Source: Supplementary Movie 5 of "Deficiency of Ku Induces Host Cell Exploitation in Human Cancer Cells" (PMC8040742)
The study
The authors delete XRCC6, which codes for the DNA-repair protein Ku70, in human colorectal cancer HCT116 cells and film how the surviving cells behave. Ku70 f/– cells were treated with 10 nM 4-hydroxytamoxifen for 5 days to give Ku70-null cells.

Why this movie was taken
It is part of the live-cell description of these cells and follows a giant cell and its surroundings. Green-labelled cells (H2B-EGFP, nuclei; Palm-EGFP, membranes) and red-labelled cells (H2B-mRFP, nuclei; Palm-tdTomato, membranes) were mixed 1:1 one day before imaging. There was no drug selection, so nuclear signal dominates and only a small fraction of cells show the membrane label. Left panel: phase contrast; right panel: the same field merged with green and red fluorescence. Yellow arrows are the authors' marks. One image every 5 min; printed clock (read as h:min:s) from 00:00:00 to 33:35:00. Scale bar 25 µm. The movie number is inferred from the file name and the giant cell in view.

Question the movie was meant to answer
How do the giant cell, its membrane and the places marked by arrows change over time?

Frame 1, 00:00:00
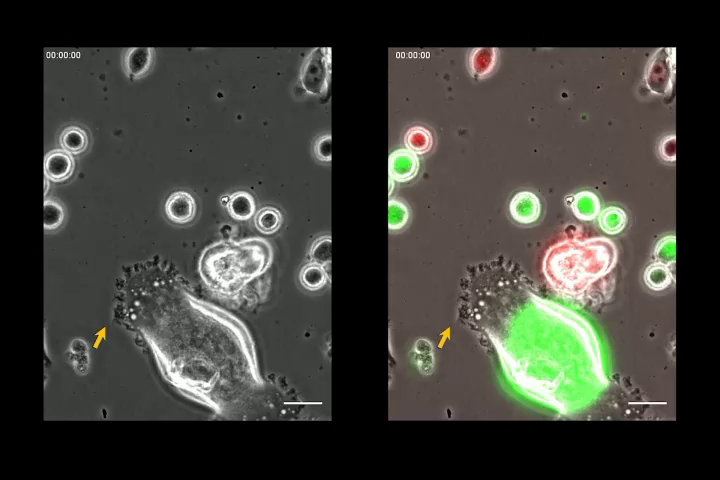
Ku70 normally pairs with Ku80 to clamp broken DNA ends for non-homologous end joining. Human cells that lose Ku mostly die; telomere loss was reported in HCT116 cells without Ku80, but Ku70 loss in another human line killed cells without clear telomere shortening, so the cause is unsettled (PMC10374653). This experiment follows the survivors. Because cells carrying H2B-EGFP or H2B-mRFP were mixed, exchange of material or fusion between cells could show up as both labels in one cell.

At the start, one giant cell, over 150 µm long against roughly 20 µm for its rounded neighbours, is attached and polarised. Its thick body, with phase-bright flanks, is filled with EGFP, which fits a very large chromatin mass. Saturation and out-of-focus light, or some membrane EGFP, prevent drawing the nuclear outline or counting nuclei. Such size probably reflects repeated genome duplication without division, though earlier fusion could also produce it.

At both ends the cell spreads thin, EGFP-poor sheets edged with dark, knobby folds, probably actin-driven ruffles; the arrow marks the edge of one. Phase-bright vesicles in this sheet may be endocytic vacuoles or lipid droplets. A large, irregular mRFP-labelled cell or cluster abuts the giant's flank, with ragged blebs suggesting stress or death. The two labels remain essentially separate, so nothing yet indicates exchange between them.

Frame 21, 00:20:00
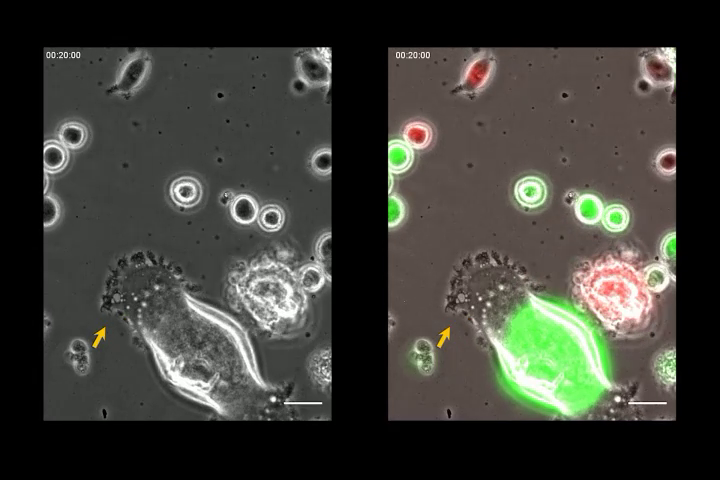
The giant cell is actively extending its arrowed sheet while its body stays anchored, and probably drinking in fluid at the ruffling edge. The edge beside the arrow gains roughly 8 µm in 20 minutes, and its dark folds change shape and position from one time point to the next, which fits continuing actin assembly. By 00:20 a round, phase-bright compartment a few micrometres wide has appeared among the folds beside the arrow, where there was none at the start. Formation inside ruffles favours a macropinosome, a vacuole made when a fold closes over medium, over a lipid droplet; no fluid tracer confirms it. Ruffles at the opposite end become smaller, so the two ends are remodelling separately. The EGFP-filled body barely changes.

The mRFP-labelled neighbour moves as one unit, favouring a single cell or a tightly bound cluster. It blebs from changing sides and shifts about 30 µm along the giant's flank, while nearby round cells move only slightly, arguing against bulk flow. Blebbing probably reflects actomyosin contraction pushing cytoplasm through weakly attached membrane; blebbing migration, rolling with loose adhesion, or early apoptosis could all explain it. At 10 minutes the labels overlapped at the contact, but they are now separate, so the overlap was probably superposition rather than fusion. The neighbour now touches a small, weakly EGFP-labelled cell.

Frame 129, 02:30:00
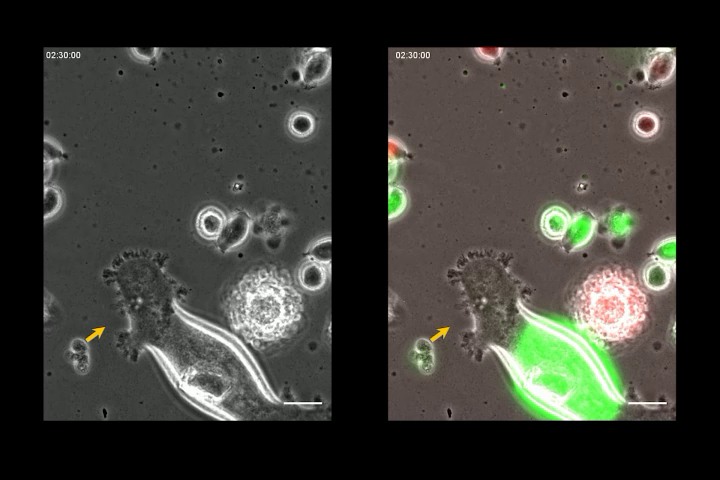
The giant cell forms vesicles at its arrowed edge while its body starts moving away from the sheet. Just after 00:20 a cluster of bright vesicles lies among the ruffles, and fewer, larger ones sit deeper in the sheet by 00:40. A second batch appears inside the arrowed fold at about 01:45, gathers into a larger vesicle by about 02:00 and lies further inside by the end. Birth at ruffles, inward movement and apparent merging fit macropinocytosis, though no fluid marker proves it. Older vesicles fade, through emptying, fusion or a change in focus.

The EGFP-filled body and its flanks shift roughly 10 µm toward the opposite end while the front's far edge stays in place, drawing the sheet into a narrower, longer neck. Beside the arrow, the edge retreats into a smooth concave arc between two ruffled corners, probably because contractile tension pulls it in between adhesions.

The mRFP-labelled neighbour rounds up, and its ragged blebs give way to a nearly even knobby rim. It separates from the small, weakly EGFP-labelled cell but stays against the giant. Stable rounding could be loss of adhesion or early death; the labels give no evidence of fusion.

Nearby, a small EGFP-labelled cell shrinks, blebs, then loses its bright outline and swells into dark lobes, probably apoptosis followed by membrane failure. Its partner elongates and detaches from it.

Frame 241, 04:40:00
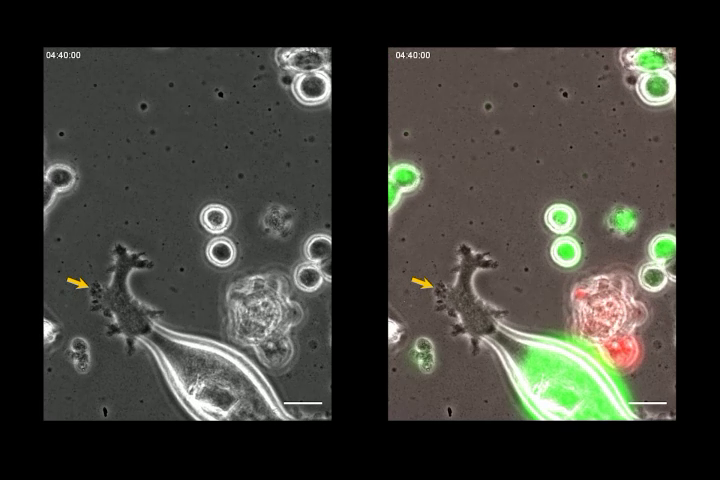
The giant cell is pulling its arrowed sheet into a slender process. The sheet narrows steadily from about 40 to 15 µm while its tip holds, and the bright flanks converge on a tapered neck as the body shifts roughly 10 µm further away. Its edge facing the mRFP-labelled neighbour becomes a smooth concave arc, probably contractile tension between the remaining adhesions. By contrast, the arrowed side, earlier concave, pushes out knobby folds, so local actin assembly probably persists while the sheet as a whole retracts.

The neighbour is probably dying. It shrinks and stays phase-bright for about an hour, then within some 45 minutes bulges, breaks into lobes and turns pale and swollen, fitting apoptosis followed by membrane failure. The mRFP concentrates in one small lobe and a spot, perhaps chromatin fragments, although a second cell leaving a cluster is possible. Label overlap occurs only at the contact with the giant's glow, so fusion remains unsupported.

Nearby, the elongated EGFP-labelled cell rounds up beside its partner, so its spreading was transient.

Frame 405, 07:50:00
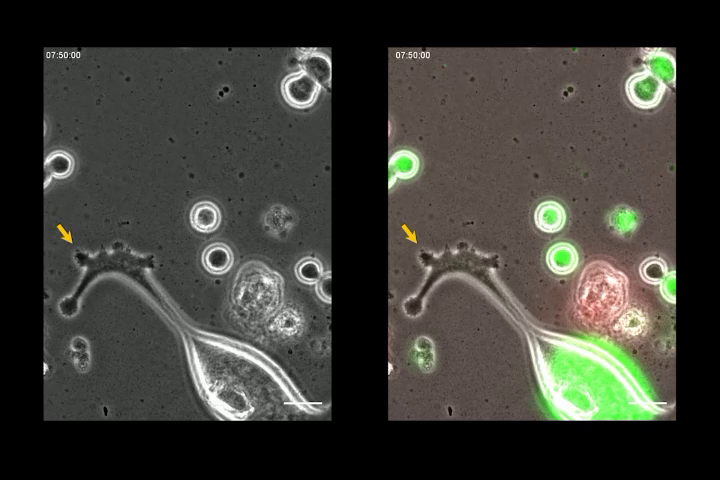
The giant cell draws its front into a tethered fan. As the body moves roughly 25 µm further away, the neck becomes a stalk under 10 µm wide and some 60 µm long. The end stays attached and spreads sideways, with dark ruffles bordering its outer edge, including at the shifted arrow. A knob-tipped arm remains where a bright object briefly touched the sheet, so adhesion or pulling there may have shaped it. Smooth concave edges fit membrane tension between adhesions; local actin assembly probably keeps the rim active.

The mRFP-labelled neighbour dies: within 30 minutes smooth, mRFP-filled balloons swell to about 30–40 µm, then fade by 06:15, leaving a faint remnant. This fits osmotic swelling and membrane rupture. The bright lobe I called possible chromatin fragments was more likely an early balloon holding diffusible mRFP. A weakly EGFP-labelled cell also shrivels and blebs, probably apoptosis, then drifts against the remnant. The giant shows no detectable mRFP uptake.

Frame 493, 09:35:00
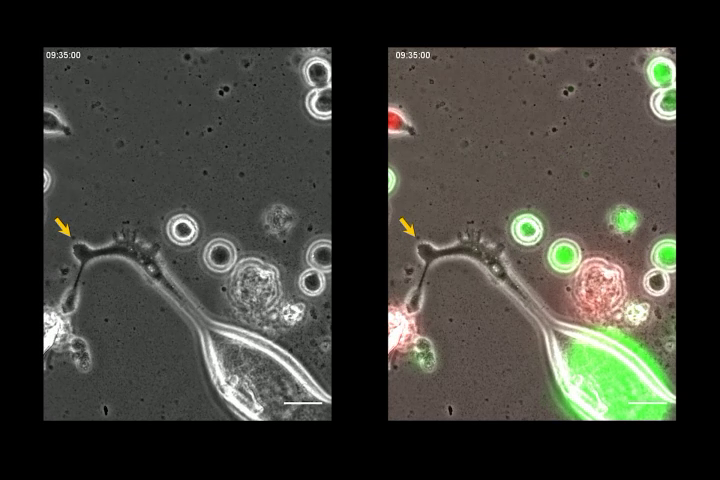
The giant cell's fan is collapsing into strands while its far end stays attached. As the body and neck move about 12–14 µm further away, the arrowed part of the fan thins to a bare arm, and the knob-tipped side arm becomes a fine thread. Dark cytoplasm with phase-bright vesicles gathers where the fan meets the stalk, and finger-like projections persist on that stretch. Cytoplasm is probably being drawn back under tension while adhesions hold the tips, with actin remodelling still local. The vesicles therefore did not disappear for good.

A bright, irregular mRFP-labelled cell or cluster enters the field and reaches the thread's knob by the end. The labels show no transfer there, although contact is recent and the thread carries too little EGFP for a sensitive test.

A round EGFP-labelled cell moves about 17 µm toward the fan, putting out transient dark blebs or folds, so it is probably crawling. The mRFP-labelled remnant barely changes, while the shrivelled cell beside it condenses further, fitting continued dying.

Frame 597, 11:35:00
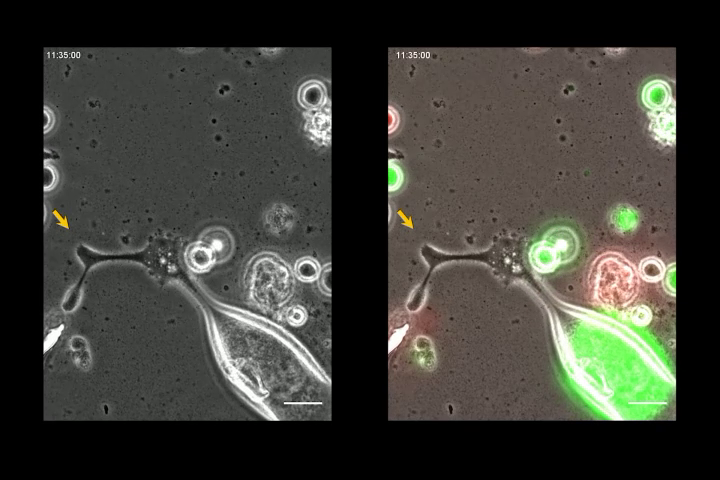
The giant cell is reeling its trailing cytoplasm back together while its far tip stays attached. The vesicle-rich pad at the base of the arm gathers into a rounded swelling fringed with short projections, and the arm beyond it straightens mostly within the first hour. The stalk shortens from about 50 to 30 µm as the pad is drawn in and the body, which had been retreating, shifts roughly 10 µm back and sideways. Contractile tension against the tip's adhesion probably straightens the arm, while the fringe suggests local actin activity.

The mRFP-labelled visitor withdraws early, leaving the thread's knob as an enlarged bulb without clear mRFP, so the contact was brief and shows no transfer.

Two round EGFP-labelled cells converge beside the pad and overlap at different heights, so one probably climbs over the other; sharing one label, they cannot reveal fusion. The shrivelled cell by the remnant rounds up smoothly, making my reading of continued dying less certain. At the field's edge, a blebbing, weakly EGFP-positive cell or cluster appears, perhaps dying.

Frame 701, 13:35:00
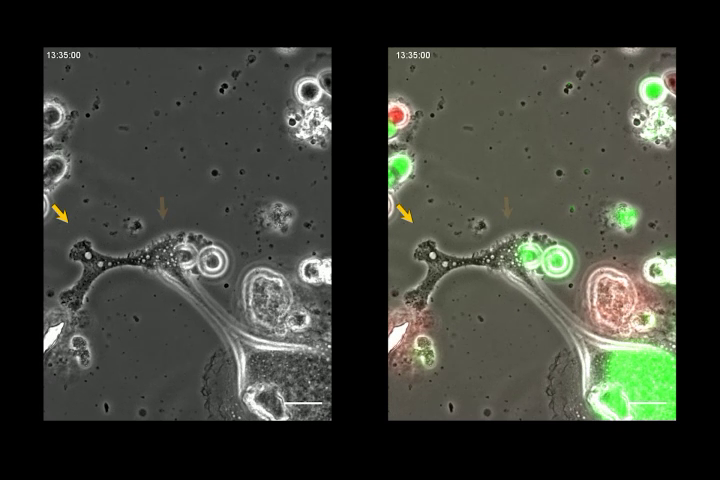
The giant cell reverses the arm's collapse. A small vacuole appears in the arm's tip lobe at the first arrow by about 12:20 and grows to roughly 5 µm by 13:00. From about 12:35 the bare arm refills with vesicle-rich cytoplasm, the tip spreads into a ruffled, forked end and the side thread becomes a broad limb. Cytoplasm probably flows outward along the arm while actin assembly re-expands its attached ends, and the tip vacuole fits renewed uptake at ruffles. The whole field loses focus and its background changes at about 11:50, so a disturbance of the dish could have helped trigger this spreading; refocusing alone cannot explain the widening. Meanwhile the body moves away again by about 30 µm, lengthening the stalk, and a new ruffled sheet spreads roughly 25 µm from its flank by the end, so front and body are active independently. An EGFP-poor zone opens between the EGFP mass and neck, suggesting the chromatin-filled region shifts back within the cell.

The overlapping EGFP-labelled cells settle side by side; one sits over or against the pad, where a new arrow is fading in and dark ruffles gather. Their shared label cannot distinguish contact from fusion. The limb reaches the mRFP-labelled visitor again without clear mRFP uptake. At the field's edge, EGFP- and mRFP-labelled cells adjoin, but their signals remain distinct.

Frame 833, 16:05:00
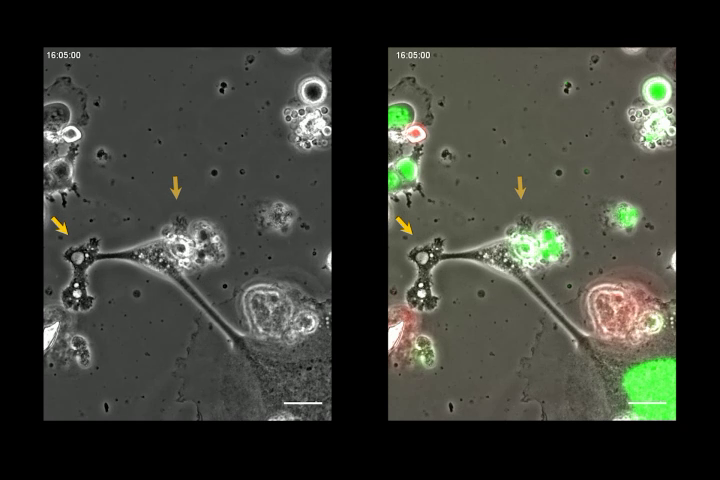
The giant cell flattens its body into a broad sheet while its trailing arm thins again. The phase-bright flanks fade by about 14:50, and the ruffled flank sheet advances a further 15–20 µm. Another thin edge spreads past the stalk and alongside the mRFP-labelled remnant. The EGFP mass recedes about 15 µm, and the stalk straightens into a taut strand, so spreading and traction are probably coupled.

Along the arm, cytoplasm drains from the middle and collects in two ruffled end lobes. The vacuole at the first arrow swells to about 8 µm by 15:00 and a second enlarges in the other lobe, perhaps by fusion or fluid uptake at their ruffles. The refilling I noted was therefore temporary. Folds at the second arrow persist on the pad, suggesting local actin activity.

The paired EGFP-labelled cells stay smooth and round until 15:45, then bleb within 20 minutes. The outer one's EGFP brightens as one round mass, then separates abruptly into at least two masses while the cell itself becomes lobed. This fits a round mitotic cell entering anaphase and starting to furrow, with blebbing at its surface, better than apoptosis, though chromosomes are not resolved. Their shared label still hides any exchange with the giant.

At the field's edge, an EGFP-labelled cell spreads beside a small, phase-bright mRFP-labelled body. Their signals overlap briefly, then separate, favouring superposition over fusion.

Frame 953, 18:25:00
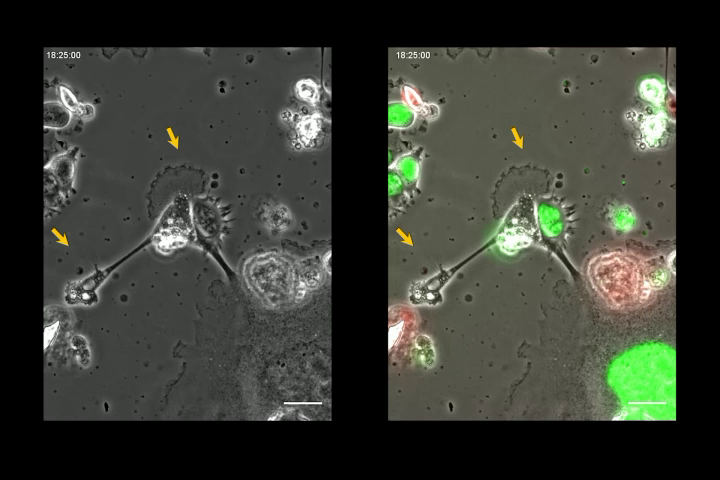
The giant cell spreads its pad again while pulling in part of its trailing end. Near the second arrow, the pad grows a thin sheet with a scalloped rim from about 17:40, reaching about 40 µm across by 18:25, consistent with local actin assembly. At the first arrow, the upper end lobe lets go and draws into the lower, still attached one, straightening the arm and leaving fine threads, probably retraction fibres. The stalk shortens by roughly half as the body's sheet advances along it; the EGFP mass and the mRFP-labelled remnant also shift, so the sheet may carry the remnant.

The outer EGFP-labelled cell begins to divide but probably fails to finish. At about 16:15 it shows two rounded bodies, each with an EGFP mass, beside a small dark bleb. By about 16:40 they form one dumbbell, the constriction then relaxes, and by 18:25 a single spiky cell holds both masses. Regression of the cleavage furrow, making a binucleate cell, explains this sequence best, although refusion of separated daughters cannot be excluded. Its partner shrinks, becomes blebbed and stays phase-bright as it moves across the pad, perhaps dying; a bright boundary separates pad and spread cell, arguing against their fusion.

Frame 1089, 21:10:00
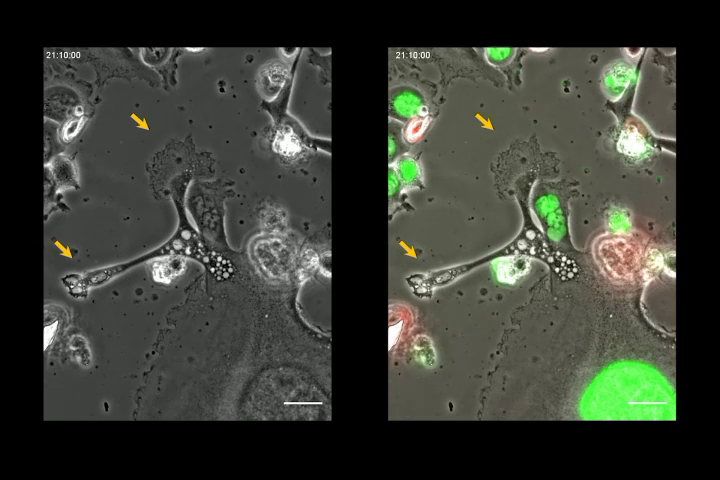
The giant cell is moving vacuole-rich cytoplasm back from its trailing pad toward the body. The pad's sheet at the second arrow expands until about 19:20, then its neck narrows while the rim keeps ruffling. Vacuoles in the pad enlarge to about 5 µm, probably by fusion or fluid uptake; from about 20:05 small ones pass along the stalk, and from 20:15 a cluster gathers where the stalk meets the body. They carry no EGFP above the surrounding cytoplasm, while the nucleus shines strongly, so they are not micronuclei packed with H2B-EGFP chromatin; fluid-filled vacuoles fit better. The other arm widens again as vacuoles appear along it. Meanwhile the body's sheet advances roughly 15–20 µm. The EGFP mass shifts about 20 µm, its smooth dome matching a rounded phase outline at least 60 µm across. This supports one enormous nucleus, though overlapping nuclei remain possible.

The spread EGFP-labelled cell flattens and swaps its spikes for a smooth side and a ruffled end. Its paired masses resolve into several lobes, favouring a multilobed or micronucleated nucleus, perhaps from faulty mitosis, over my simple binucleate reading. A bright gap separates it from the pad's neck, although their lower boundary is unclear. Its former partner slips off the pad, still phase-bright and without visible fusion.

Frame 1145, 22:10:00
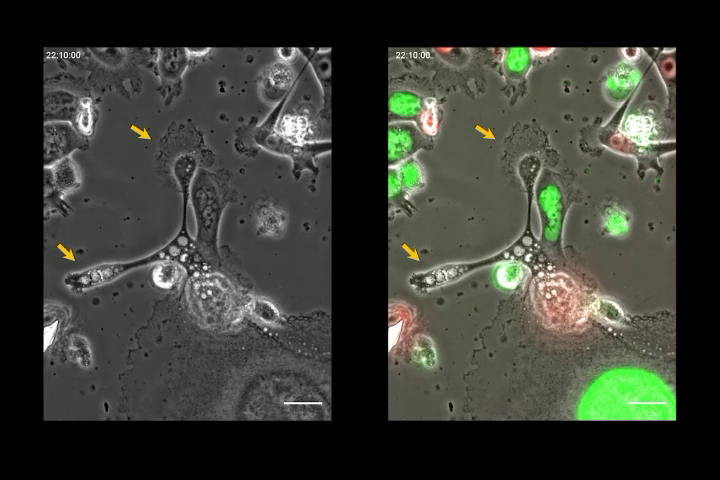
The giant cell is retracting an extension beside the stalk and probably dragging the mRFP-labelled remnant with it. The remnant travels about 50 µm, mostly by 21:30, and settles over the vacuole cluster. Meanwhile the smooth concave arc in the giant's edge straightens, and ruffles then form along that edge. The shrivelled EGFP-labelled cell stays behind, arguing against bulk flow and supporting attachment of the remnant to the giant. Vacuoles show through the remnant, but this is overlap; neither engulfment nor mRFP uptake is evident.

At the second arrow, the neck thins from roughly 10 to 3 µm as vesicle-bearing cytoplasm gathers into a teardrop inside the still-attached pad. Contraction probably squeezes contents both ways, so drainage toward the body is incomplete. The other arm's forked tip tapers around lined-up vacuoles.

The multilobed EGFP-labelled nucleus lengthens beside the stalk. In the upper cluster, an mRFP-labelled cell spreads out from beneath a blebbing EGFP-labelled one, showing distinct nuclei rather than fusion.

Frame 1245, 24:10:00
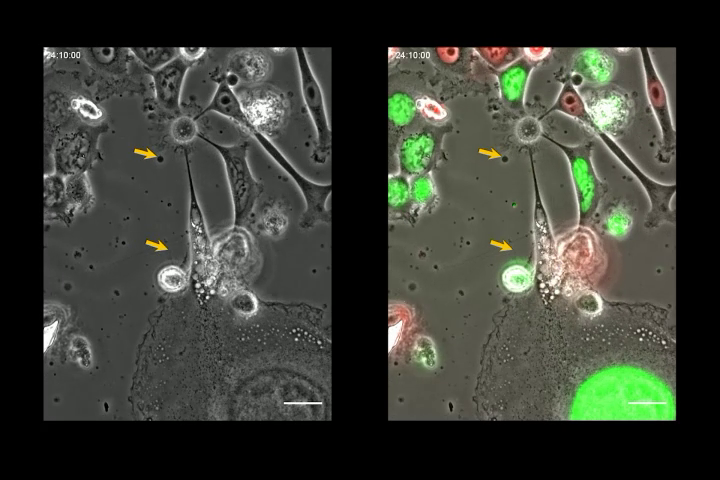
The giant cell reclaims its side arm in one burst and almost isolates its pad. The vacuole-filled arm shortens slightly until 22:50, then its tip lets go and recoils about 45 µm within the next five minutes. By 23:10 the arm has collapsed into the stalk base, leaving a bleb that later smooths away, as expected when stored tension outlasts adhesion. Its vacuoles join the cluster near the body, so this retraction carries them toward the nucleus in bulk; the cluster then stretches along the stalk.

The pad's teardrop rounds into a phase-bright sphere about 17 µm across, mostly by 23:50, while its ruffled skirt shrinks to short spikes. It moves roughly 25 µm away, drawing its link to the giant into a long, fine thread. The multilobed EGFP-labelled cell and the spreading mRFP-labelled cell extend processes to it, so they may be pulling. No clear label enters the sphere, so cytoplasmic continuity or fusion is unproven; it could pinch off as an anucleate fragment.

The mRFP-labelled remnant slides off the vacuoles toward the multilobed cell's tail, confirming overlap rather than engulfment and weakening my view that the giant alone moves it.

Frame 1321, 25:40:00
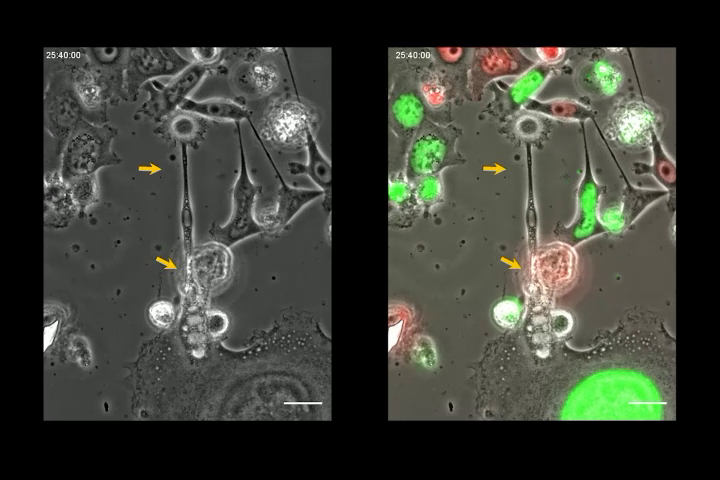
The giant cell re-spreads its pad and refills the link to it, while its body's sheet retracts. The pad's ruffled skirt widens clearly by 24:50, reaching roughly 35 µm, and its bright dome becomes a ring with a darker centre, fitting flattening through renewed adhesion and actin assembly. The fine thread thickens to a granular strand about 3–4 µm wide, so cytoplasm probably moves along it, though from which end is unclear. This weakens my suggestion that the pad was about to pinch off as an anucleate fragment.

From about 24:40, the sheet edge draws back some 20–30 µm into a concave arc, but the EGFP-filled nucleus barely moves. Vacuoles form a column of fewer, larger compartments, probably by fusion. The remnant and two round cells shift with it, supporting attachment to the giant.

The multilobed EGFP-labelled cell lets go of the pad by about 25:10, so its pull is not needed to keep the link stretched. At the lower arrow, mRFP glow overlaps the stalk, without clear uptake or fusion.

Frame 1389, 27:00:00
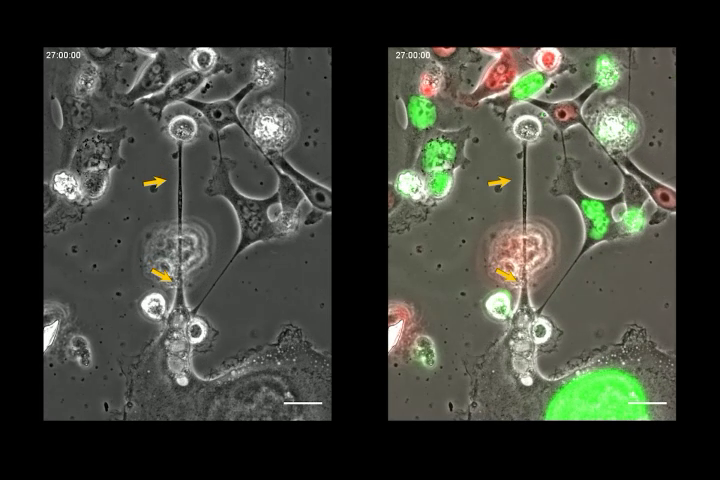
The giant cell sends a packet of vacuole-bearing cytoplasm out along its link. The spindle-shaped bulge creeps at first, then travels faster after 26:05, covering roughly 45–50 µm in about an hour and merging with the pad by 26:45. This answers the direction I left open: the net flow here is outward, perhaps squeezed along by cortical contraction or carried on microtubules. Behind it the link thins to a taut, faintly beaded thread, and the pad loses its skirt and rounds into a granular sphere about 17 µm across. Its re-spreading was therefore temporary, and the fine thread again makes pinching-off possible.

The multilobed EGFP-labelled cell pulls away, stretching its tail into a thread anchored beside the vacuole column. This shows firm contact with the giant but not open continuity. The mRFP-labelled remnant shifts about 20 µm across the link, farther than the giant's nucleus (about 10 µm), so its attachment is loose. Its mRFP surrounds the thread by overlap, without visible uptake.

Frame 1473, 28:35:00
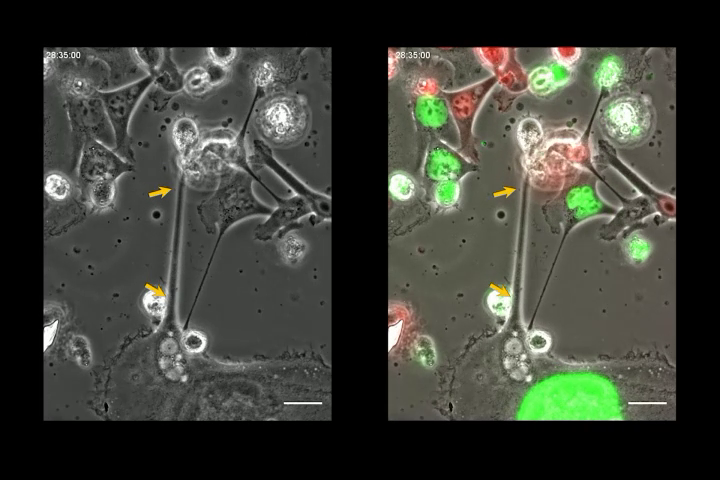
The giant cell is refilling its link with cytoplasm, this time as a broad stream. By 27:30 the strand is thickened at the body end and tapers toward the pad; the widening then spreads along it until, by 28:35, the strand is about 5–6 µm wide along most of its visible length. This pattern suggests outflow from the body, while the large vacuoles stay behind. The pad's sphere becomes a spiky teardrop, and its renewed connection weakens the pinching-off possibility. Meanwhile the giant's sheet advances sideways, its concave edge straightens, and its nucleus shifts roughly 20 µm, so body spreading and link filling coincide.

The mRFP-labelled remnant travels about 60 µm along the link, mostly between 27:10 and 27:50, then slides off toward the small mRFP-labelled cell moving in beside it. Round cells at the stalk barely follow, arguing against bulk flow. Membrane movement or pulling by neighbours may carry it; the multilobed cell's ruffled end reaches it. The two mRFP signals overlap, so fusion cannot be judged, and the link shows no clear mRFP uptake.

In the upper cluster, a spread EGFP-labelled cell rounds up by about 27:40 and shows two separate bodies by 28:35, probably a division.

